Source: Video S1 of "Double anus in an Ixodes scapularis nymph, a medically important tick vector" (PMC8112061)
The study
The authors reared I. scapularis larvae on mice, let them molt to nymphs, and examined one unfed nymph with a local abnormality (two anuses) beside a normal nymph, by stereomicroscopy and scanning electron microscopy.

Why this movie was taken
The authors inject material into ticks through the anal pore, which physically disrupts it. They injected a host cell-free dense core form of the bacterium Anaplasma phagocytophilum into one anus of the abnormal nymph and viewed ticks under a stereomicroscope 2 h later. Ventral view, ticks placed on their dorsal side on double-sided tape on a slide. Left: normal nymph with a single anus; right: abnormal nymph with two anuses. Whether the normal nymph was also injected is not clearly stated. No fluorescent marker. The scale at the right edge indicates 1 mm (presumably the spacing of the ruler marks). Frame interval and duration are not stated. The text "Neelakanta Lab" is a label.

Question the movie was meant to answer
What is the overall condition and movement of the abnormal nymph after microinjection, alongside the normal nymph?

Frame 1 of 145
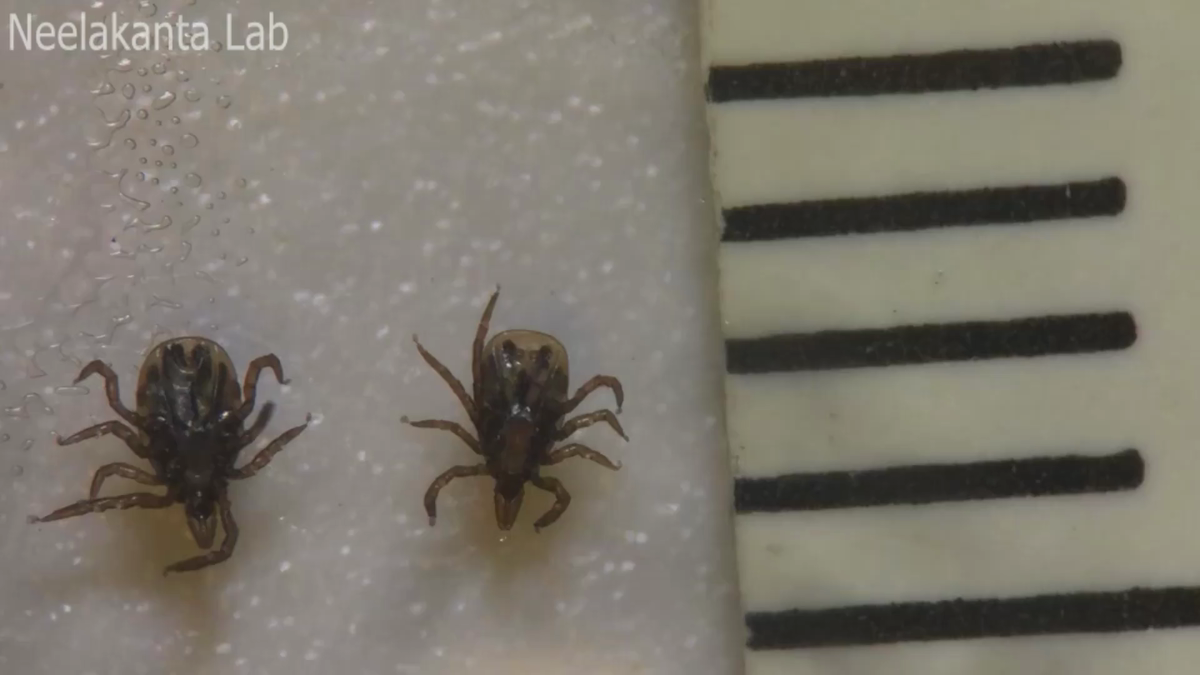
Two unfed *Ixodes scapularis* nymphs lie belly up with their mouthparts pointing down the frame, the normal one on the left and the two-anus one on the right. Each has eight jointed legs around a body about 1 mm long, judged against the ruler. The dark lobes seen through the thin posterior cuticle are probably midgut branches, and the flat, unstretched body fits an unfed tick.

In ticks, the synganglion, a fused central nerve mass, coordinates the legs. Muscles flex them, while extension is thought to rely partly on hemolymph pressure. The anus is a valved pore that empties the rectal sac, which collects gut waste and guanine from the Malpighian tubules. Injecting *Anaplasma* through it breaches this outlet, so leakage, tissue damage or lost pressure could weaken movement. The movie tests whether the abnormal nymph still moves 2 h later; that is probably too early to reveal much about infection itself.

Both nymphs hold their legs splayed and partly bent rather than tightly curled, and the abnormal one stretches two legs toward its rear. Its body keeps its outline, with no obvious collapse or leaked fluid. These postures suggest retained pressure, but one frame cannot show active movement. The anal openings are not resolved at this magnification.

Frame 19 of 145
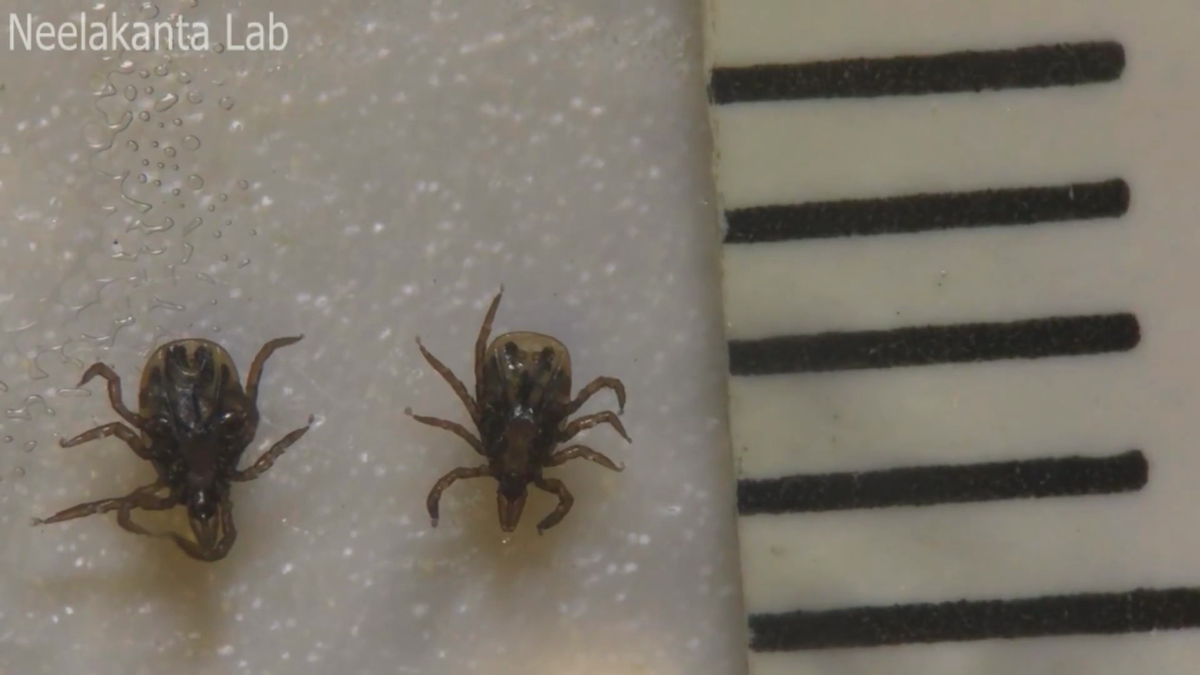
The normal nymph is actively working its legs, so its synganglion, motor nerves and leg muscles are functioning. On the side facing the other tick, a free leg folds against the body early on. After a quieter stretch, a burst follows: the hind leg on that side straightens, a second leg on the far side swings forward across its neighbour toward the mouthparts, and the foreleg curls in around them. Several other legs stay put, perhaps held by the tape. This looks like irregular searching for a foothold by an overturned tick, rather than a stepping rhythm. The straightening leg fits muscle flexion opposed by hemolymph pressure, though the movie cannot measure that pressure.

The abnormal nymph makes no fast stroke, but its second leg on the side facing the normal nymph creeps. The tip drifts rearward by about 0.06 mm while the body, the other legs and the surrounding tape keep their places, so the leg itself is moving. Weak muscle activity could drive this, but so could a joint settling passively: in locust legs, joint forces can go on moving a limb slowly without motor input (PMC3739007). The creep therefore does not yet prove motor control, and the lack of strokes could reflect rest, adhesion or injury.

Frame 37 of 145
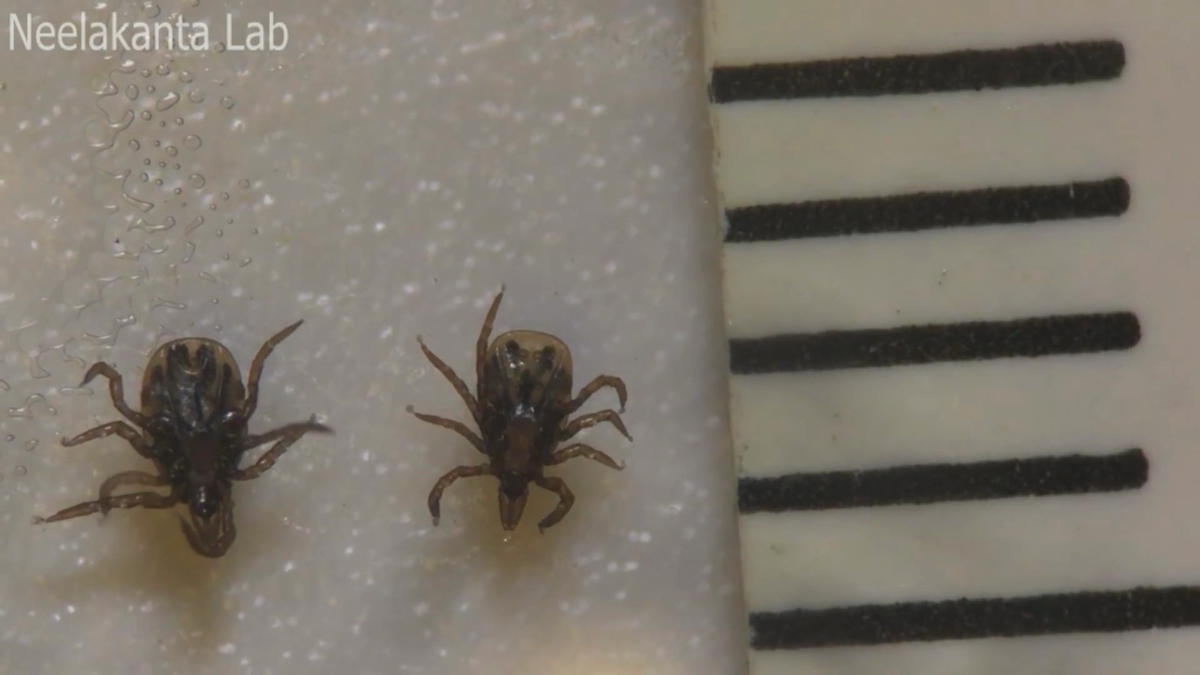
The normal nymph rests, then starts another burst, so its motor system is working in bouts. For most of the interval, only the hind leg facing the other tick clearly changes, straightening slightly toward the rear. Then two legs on opposite sides move almost together. The leg that had been folded against the body swings out and reaches across its neighbour, blurred by its speed, while the far-side leg that had crossed toward the mouthparts swings back and arches over its neighbour. The foreleg stays curled around the mouthparts.

The near-simultaneous start suggests a shared command from the synganglion. In walking arachnids, legs on opposite sides are often coupled, but one joint swing does not show a gait. Without ground contact, these sweeps are probably righting attempts.

The abnormal nymph's second leg has almost stopped creeping, moving only about another 0.01 mm, and no other leg changes. A creep that slows smoothly fits settling of a joint at least as well as muscle work. Because its neighbour also pauses for long stretches, this near-stillness remains compatible with rest as well as with injury or adhesion.

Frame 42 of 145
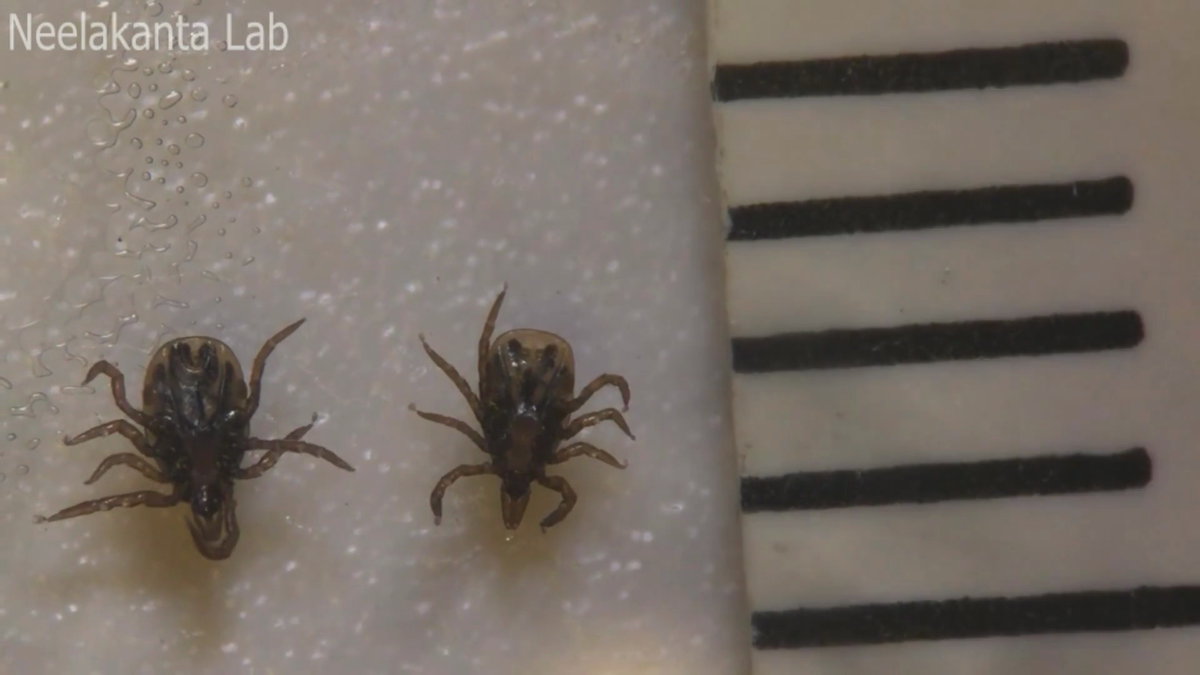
The normal nymph completes the two-leg burst, and its legs slow into new outstretched positions. On the side facing the other tick, the sweeping third leg keeps extending across its neighbour, its tip moving outward and toward the mouthparts in ever smaller steps as its blur disappears. On the far side, the arched second leg swings rearward off the foreleg and opens out beside it. The two legs thus move together but in opposite directions along the body. That does not match ordinary walking: in the alternating gait typical of eight-legged arachnids, a second leg and the opposite third leg usually swing the same way. It looks more like a flailing or righting pattern, although one stroke cannot define a pattern. The slowing is probably the end of extension, as joint stiffness and flexor tension balance the extending force. Neither leg visibly levers the body over, so the righting attempt gains no purchase.

The hind legs and the foreleg around the mouthparts hardly change. The abnormal nymph makes no stroke, and its posture is practically unchanged, which adds only a short stretch to its lack of vigorous movement.

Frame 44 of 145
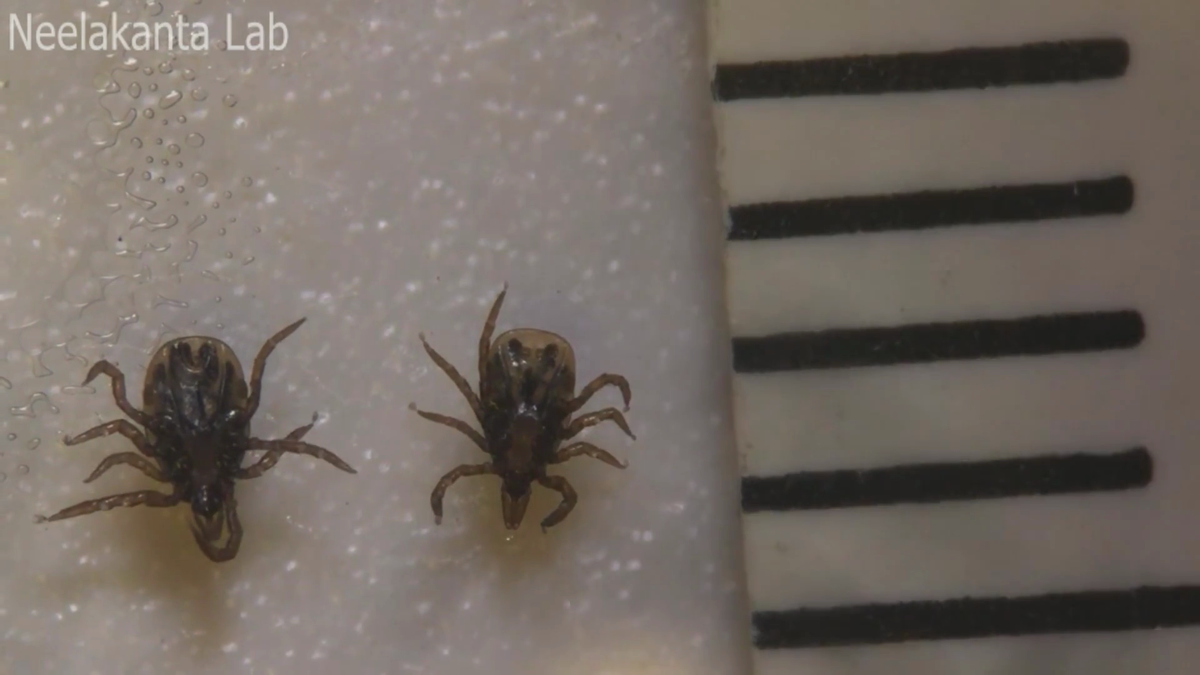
The normal nymph has stopped sweeping its legs and now holds the posture the burst left behind. The leg reaching across its neighbour and the opened far-side leg stay outstretched, and neither recoils toward its earlier position. The stroke has therefore ended, at least briefly, rather than passing straight into a return stroke, which fits movement in bouts better than a continuous stepping rhythm. Holding the legs out may need little effort: in small insects, passive joint forces outweigh the weight of a limb, and the same probably applies here, perhaps with some sustained muscle tone or hemolymph pressure.

The abnormal nymph also shows no leg movement beyond a slight shift shared with the ruler, and its posture and body outline are unchanged. With both ticks still over so short an interval, this adds nothing about whether the injection impaired it.

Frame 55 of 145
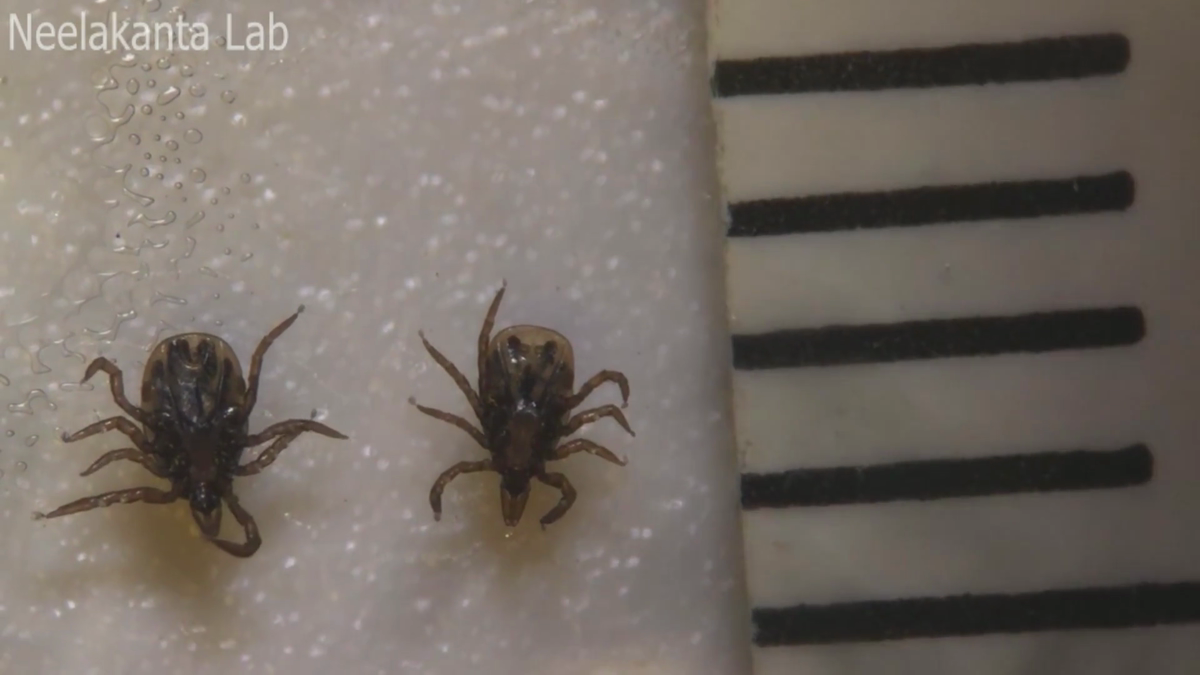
The normal nymph is moving again, but slowly: two legs on the side facing the other tick creep to new positions. The leg that had reached across its neighbour swings steadily rearward until the two legs barely overlap, while the foreleg opens away from the mouthparts, its bend moving outward and leaving them in clearer view. The pause noted earlier was therefore brief, and that leg does partly return, though without a fast back-stroke. Graded muscle activity probably drives the change; passive relaxation could contribute to the leg's return, but the foreleg's simultaneous opening makes it a less complete explanation. The far-side legs hardly change, so this phase shows no left-right alternation. In ticks, the forelegs carry Haller's organ and often serve as feelers, but whether this one is probing or seeking a foothold cannot be told.

The abnormal nymph makes no stroke. Its second leg on the side facing the normal nymph creeps rearward by about another 0.01 mm, too little and too smooth to tell muscle activity from settling, and its body outline is unchanged.

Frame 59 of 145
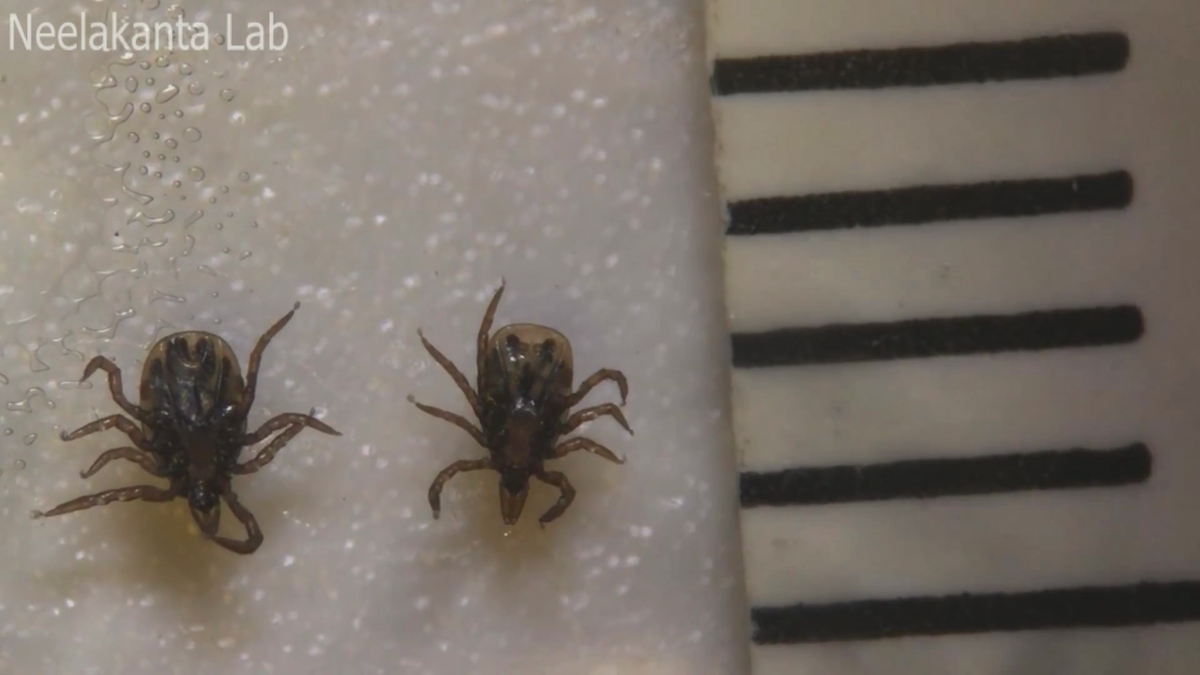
The normal nymph's slow leg adjustment is fading: the same two legs on the side facing the other tick still creep, but by only a few hundredths of a millimetre. The foreleg's bend edges a little farther out from the mouthparts, and the tip of the leg that had been returning rearward draws slightly inward. On the far side, the second leg shifts about 0.02 mm toward the mouthparts while its neighbours hold their positions, so the weak activity is not confined to one side, and no new sweep begins. Such small, smooth changes probably reflect weak muscle activity, or joints settling as activity falls; the movie cannot separate these. The nymph appears to be easing toward another pause rather than preparing a visible righting stroke.

The abnormal nymph's second leg still creeps rearward, by less than 0.01 mm, and nothing else in its posture or outline changes. With its neighbour nearly still too, this stretch says little more about the effect of injection.

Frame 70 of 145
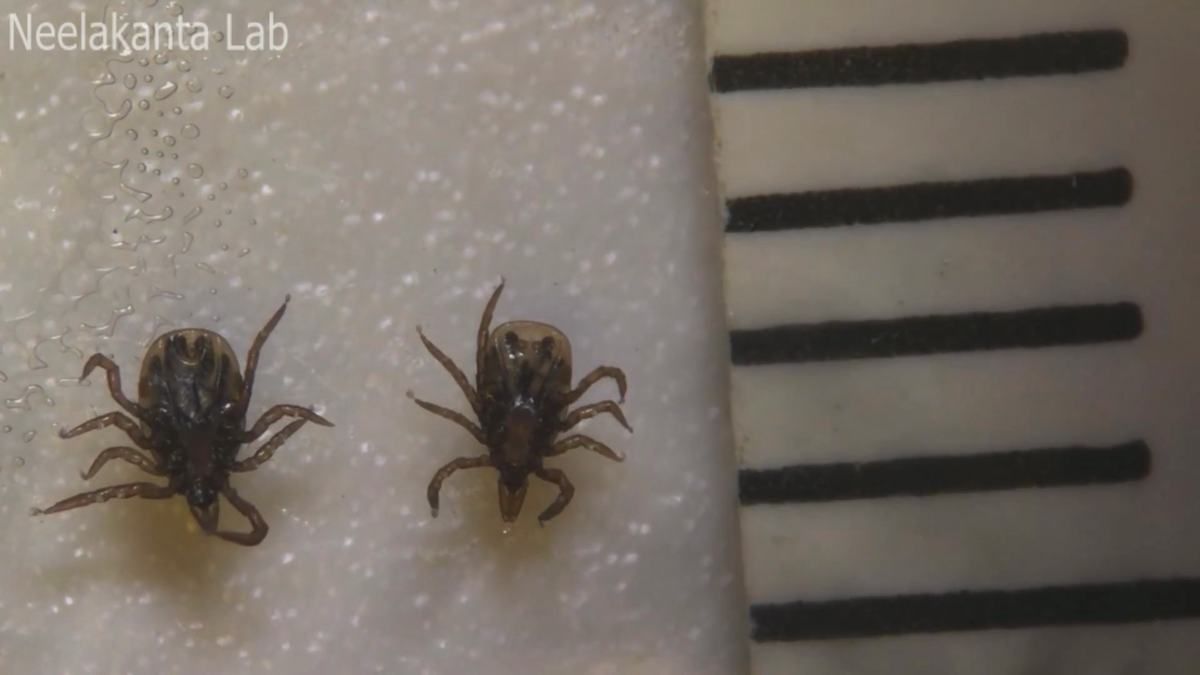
The normal nymph keeps adjusting its legs slowly instead of settling into the full pause suggested earlier. On the side facing the other tick, the hind leg now joins in, its tip drawing toward the midline. The leg that had been returning shifts a little farther inward and rearward, while the foreleg's bend opens farther from the mouthparts. These changes build gradually, each amounting to less than about a tenth of a millimetre.

On the far side, the second leg edges a few hundredths of a millimetre toward the mouthparts, mostly early in the interval, while the other leg tips stay in place. The trunk does not shift against the tape, so none of these legs is pulling the body along. Opposite changes in neighbouring legs argue for graded muscle activity, rather than uniform relaxation, though some passive settling is possible.

The abnormal nymph's second leg creeps rearward by less than 0.01 mm more, with its body outline unchanged. It has made no stroke, so muscle-driven movement remains undemonstrated.

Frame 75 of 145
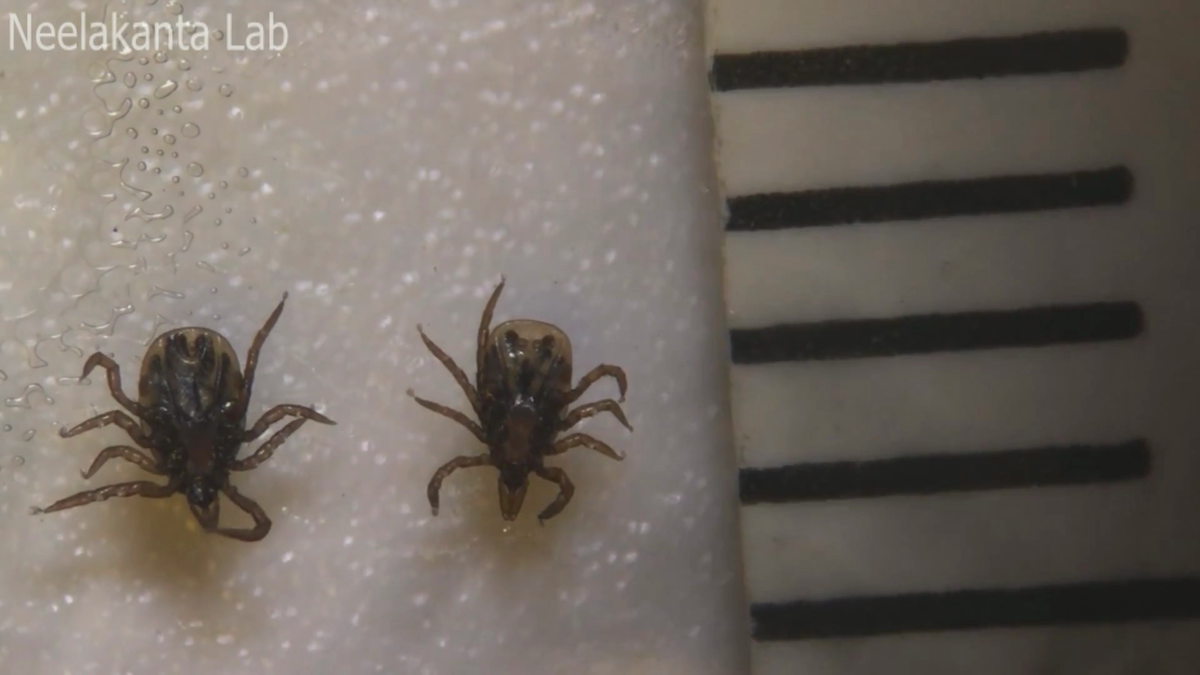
The normal nymph is almost at rest, with only weak adjustments left on the side facing the other tick. Its foreleg bend edges outward and rearward by a few hundredths of a millimetre, slightly more than the scene's drift. The hind leg holds its new line, with its tip barely moving. The neighbouring leg's inward movement has stopped, and its tip may now creep slightly outward, though this is close to the limit of what can be followed. The far-side leg tips stay in place. The foreleg's continued drift probably reflects low, graded muscle activity, but slow joint settling would look much the same. No new sweep or righting stroke starts.

The abnormal nymph's second leg has slowed to the limit of what can be followed, and no other leg moves; the dimmer light does not signify a change in its tissue. Its lack of strokes remains uninformative about injury while its neighbour is nearly still too.

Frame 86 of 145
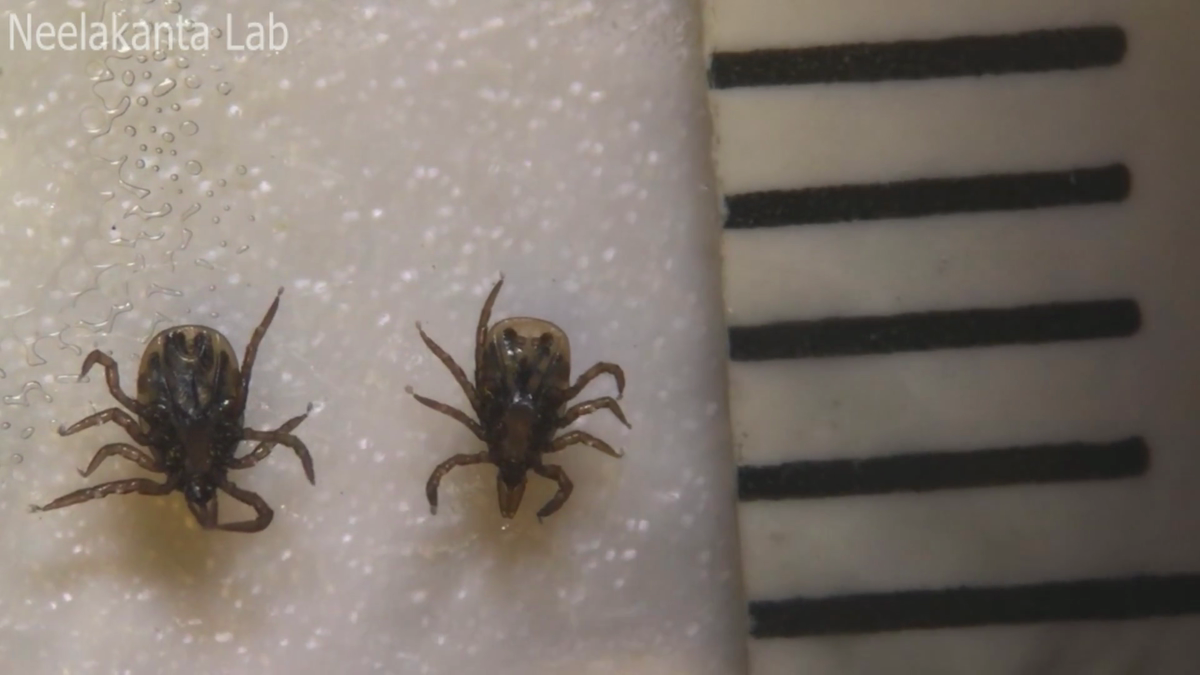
The normal nymph breaks its near-rest with a new stroke of one leg, so its motor system has again gone from quiet to active without visible prompting. On the side facing the other tick, the leg that had crept rearward stays nearly still at first. It then bends more sharply along its length and swings its tip toward the mouthparts by almost half a millimetre, crossing its neighbour. The swing begins quickly and slows toward the end, probably as flexors shorten the leg and joint stiffness or opposing pressure brakes it.

The foreleg's bend edges slightly rearward, while the hind leg and far-side legs hold their positions. Unlike the earlier two-leg burst, this stroke has no visible partner across the body, so the synganglion can probably drive legs individually. It resembles another search for a foothold, and again does not turn the body.

The abnormal nymph stays still through this bout, its outline intact. The contrast in activity is real, but adhesion or rest could explain it as well as injury.

